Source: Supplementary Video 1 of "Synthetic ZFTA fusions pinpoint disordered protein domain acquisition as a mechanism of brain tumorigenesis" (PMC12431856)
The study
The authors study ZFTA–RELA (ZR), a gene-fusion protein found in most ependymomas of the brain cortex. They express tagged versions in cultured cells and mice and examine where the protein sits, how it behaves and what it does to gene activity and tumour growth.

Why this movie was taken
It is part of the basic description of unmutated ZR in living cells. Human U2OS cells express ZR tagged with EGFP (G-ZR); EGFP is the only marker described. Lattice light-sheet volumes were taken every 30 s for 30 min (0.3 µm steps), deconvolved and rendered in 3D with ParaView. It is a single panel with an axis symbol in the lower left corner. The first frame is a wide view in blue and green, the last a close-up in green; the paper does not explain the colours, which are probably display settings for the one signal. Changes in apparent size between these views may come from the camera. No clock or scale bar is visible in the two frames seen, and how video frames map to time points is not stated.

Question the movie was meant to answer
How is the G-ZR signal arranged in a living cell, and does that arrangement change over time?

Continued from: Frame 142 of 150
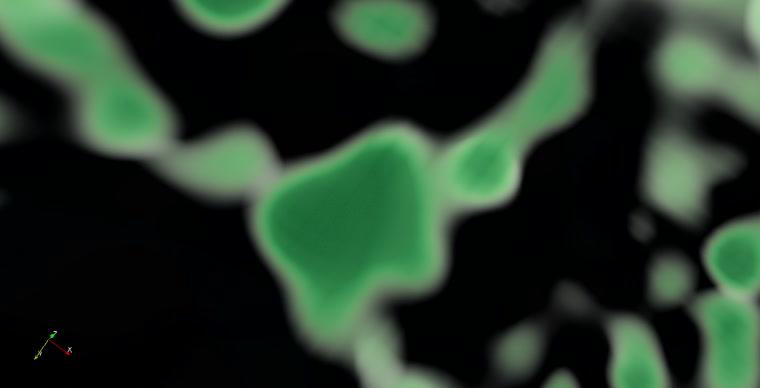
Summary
ZFTA–RELA (ZR) joins a DNA-targeting protein to RELA's transcription-activating domain; the ZFTA part sets DNA binding [PMC7666583], and the fusion enters the nucleus without an NF-κB signal [PMC13474238]. Here G-ZR most likely fills the nucleus as a weak continuous pool containing dozens of denser assemblies (frame 1). The pool fades smoothly with the zoom, independently of the remodelling, so its disappearance by frame 30 is a display change. The assemblies remodel in 13 evenly spaced abrupt steps with holds between them, so probably 14 time points are shown. At 30 s each they cover about 6.5 minutes; if they sample the whole 30 minutes, each step is over 2 minutes.

From frames 37 to 77, two large cores persist at the centre. Their bridge fills and reopens (frames 45 and 55) without the cores approaching in the view, while smaller neighbours join, separate, fade or gain density. At frame 88 the cores draw about a quarter closer and dense protein joins them; the joined body persists to frame 142. It loosens, consolidates and shortens, but stays angular. This fits mobile protein clusters constrained by a framework, probably chromatin.

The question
The movie answers this partly. G-ZR is arranged as discrete and connected dense assemblies of many sizes, surrounded by a weaker pool (frames 1 and 30), and this local arrangement clearly changes. Links break and form between frames 30 and 55, satellites turn over between frames 55 and 77, and two persistent cores become one body between frames 77 and 109. Large assemblies outlast many small ones. In the paper's companion movie of ZFTA–MAML2, rendered in a similar way, bodies of similar displayed size are rounder, and two that fuse become nearly round within a few steps. Rendering alone is therefore unlikely to explain ZR's irregular shapes, though this compares one cell with another. The movie does not establish whether the assemblies are liquid droplets, gels or chromatin-bound clusters, because steps are coarse, depth shifts and thresholds can mimic contacts, and protein exchange is not measured. The close-up follows one region of one cell, without a DNA marker.

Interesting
First, the merged body shortens yet stays angular, with arms to its neighbours (frames 88 to 142). Chromatin tethers or slow, gel-like relaxation could prevent rounding; modelling of nucleoli suggests that a chromatin network can slow coalescence [PMC8613291]. I am moderately sure of the shape but unsure of the cause. Imaging labelled DNA with faster sampling, and comparing a DNA-binding mutant of ZR, would test this.

Second, large cores persist while small satellites come and go (frames 55 to 77). Small clusters may lose protein faster or feed larger ones. I am moderately sure of the pattern, but no growth of the cores showed transfer. Photobleaching or photoactivating single assemblies, with integrated intensity tracked in 3D, would test exchange.

Third, one small body below the dumbbell appears to fade at frame 66 and brighten again at frame 77, close to where its surroundings carried it, before it is lost by frame 88. This could mark a genomic site that repeatedly gathers G-ZR, perhaps linked to transcription bursts. My confidence is low, since depth movement could mimic it, and a later speck that became a body (frames 88 to 98) did not move with the merged body. Tagging a ZR target locus and its nascent RNA alongside G-ZR would test it.

